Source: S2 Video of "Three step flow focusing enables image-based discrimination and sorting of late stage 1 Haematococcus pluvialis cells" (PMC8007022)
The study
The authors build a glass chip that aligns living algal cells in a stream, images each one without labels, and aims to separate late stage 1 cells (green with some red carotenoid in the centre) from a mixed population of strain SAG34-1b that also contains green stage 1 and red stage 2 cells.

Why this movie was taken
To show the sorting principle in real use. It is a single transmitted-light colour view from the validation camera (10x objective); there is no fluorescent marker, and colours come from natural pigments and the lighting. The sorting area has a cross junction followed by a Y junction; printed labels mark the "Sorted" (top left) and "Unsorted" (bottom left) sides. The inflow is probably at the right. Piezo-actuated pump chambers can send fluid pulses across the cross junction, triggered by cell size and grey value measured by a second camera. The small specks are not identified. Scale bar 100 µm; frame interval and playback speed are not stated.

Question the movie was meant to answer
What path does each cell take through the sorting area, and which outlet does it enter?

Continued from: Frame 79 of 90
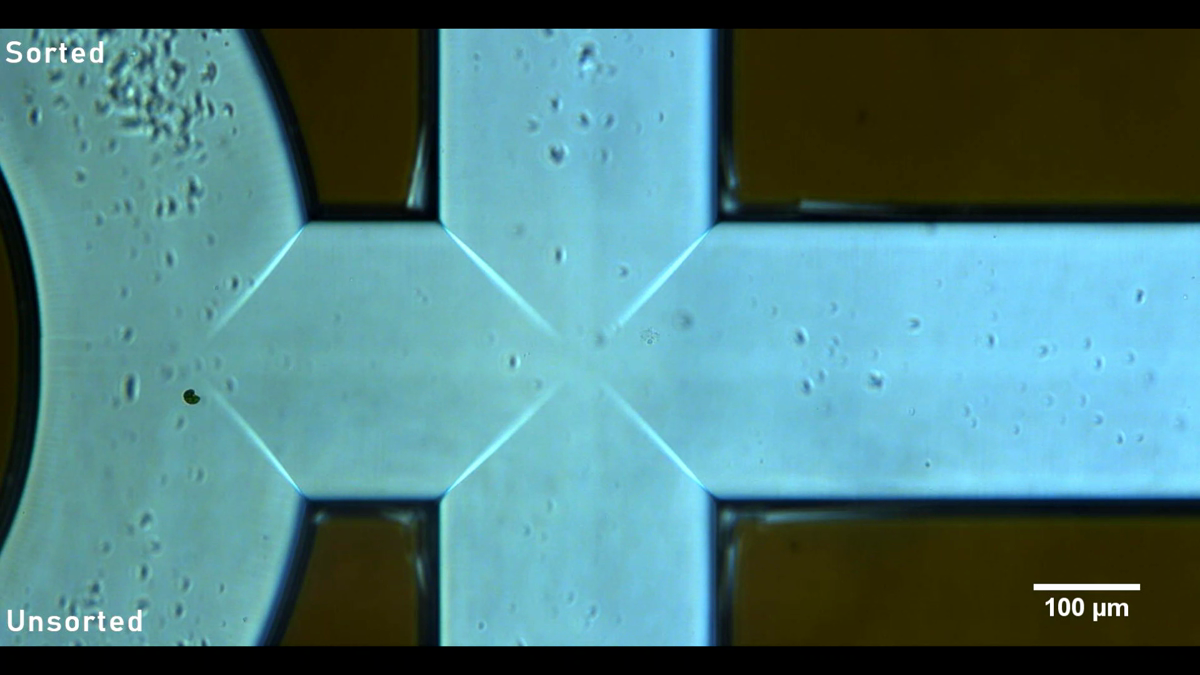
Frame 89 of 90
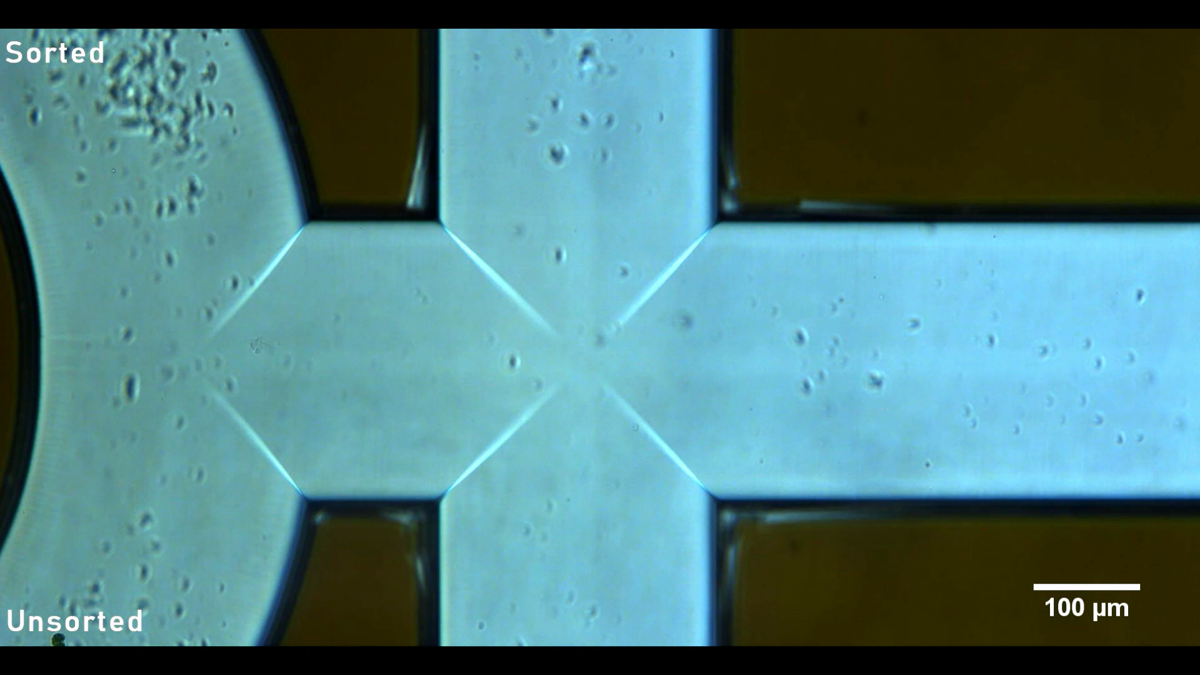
The stream has carried the fourth *Haematococcus* cell down the Unsorted branch, completing its default route without a visible pulse. The cell travelled about 260 µm along the curving branch and is now at the edge of view. Its steps lengthened from about 78 to 94 µm, as expected after leaving the slow zone where the flow divides. In the Sorted branch, the third cell made steps of only about 46 µm. Drifting specks agree: the fastest measured in the Unsorted branch made about 95 µm per step, against at most about 50 µm in the Sorted branch. This strengthens the idea that Unsorted takes more of the flow, although unequal branch width or depth could contribute.

A pale speck cluster crossed the cross junction meanwhile, drifting only about 9 µm inward, so nothing pushed the fluid there. It is nearing the Y junction about 14 µm to the Sorted side; an earlier speck on a similar track went to Unsorted, so this cluster probably will too.

Three cells thus went to Unsorted and one, shifted by the pulse, to Sorted. The movie supports selective routing. The fourth cell shows no red centre, unlike the faint one in the sorted cell, but neither stage is proven.

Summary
Laminar flow carries *Haematococcus* cells passively, and their streamlines largely set their outlets. The chip can override that default with a brief push across the cross junction.

The first cell, already at the Y junction in frame 1, entered the Unsorted branch by about frame 10 and had left view by frame 16. The second crossed the cross junction in frames 10–16 with only a few micrometres of drift, turned toward Unsorted in frames 19–25 and had gone by frame 28. A pulse began between frames 19 and 22, when specks in the Unsorted-side arm moved toward the junction. It shifted the third cell toward the Sorted side in frames 22–28 and faded around frames 34–37, probably followed by a weak return flow. The cell kept roughly 42 µm of offset at frame 31, and dividing streamlines took it into the Sorted branch by frames 43–55. The fourth, in view from frame 58, crossed undiverted around frames 67–73 and was leaving through Unsorted at frame 89. No cell visibly swam, and none stuck to the glass. Each image is repeated for three frames, and real elapsed time is unknown.

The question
The movie answers the path question clearly: the first, second and fourth cells took the Unsorted outlet, and the third took Sorted. The third and fourth approached similarly, within about 10 µm of the midline. An undisturbed speck about 19 µm to the Sorted side also ended in Unsorted (frames 55–76), so the third cell would probably have gone there without the push.

The immediate cause is shown by the fluid: specks on both sides of the third cell moved the same way as it did (frames 22–28). That a piezo pump drove this, and that an image trigger fired it, is inferred, since neither is visible. Whether sorting was correct is only hinted at: the sorted cell had a faint brown-red centre inside a green rim, as late stage 1 should, but its stage is unproven and one sorted cell cannot give accuracy.

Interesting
1. Pigmentation differs in the way the sorter would need. The second cell was reddish in its centre and weakly so at its edge, the third only in its centre, and the first and fourth looked mainly green. Astaxanthin is known to accumulate first around the nucleus (PMC5884812), so these could be stage 2, late stage 1 and stage 1. Confidence is moderate, because focus and lighting affect colour. Single-cell Raman or absorption spectra, paired with the triggering images, would test this.

2. The pulse outlasted the third cell's passage: the cell had left the junction by frame 31, but fluid there was still pushed until about frame 34. A cell following closely could be diverted too. Confidence is moderate, because few specks report the flow. Tracer beads and closely spaced cells would measure the minimum safe spacing.

3. The fourth cell kept a bright notch on its trailing side (frames 58–85), which transmits about as much light as the medium. It could be the opening of a cup-shaped chloroplast, known in motile cells (PMC4848535), or damage; its persistence makes refraction less likely. Confidence is low. A focal series with chlorophyll autofluorescence and a viability stain would distinguish these.

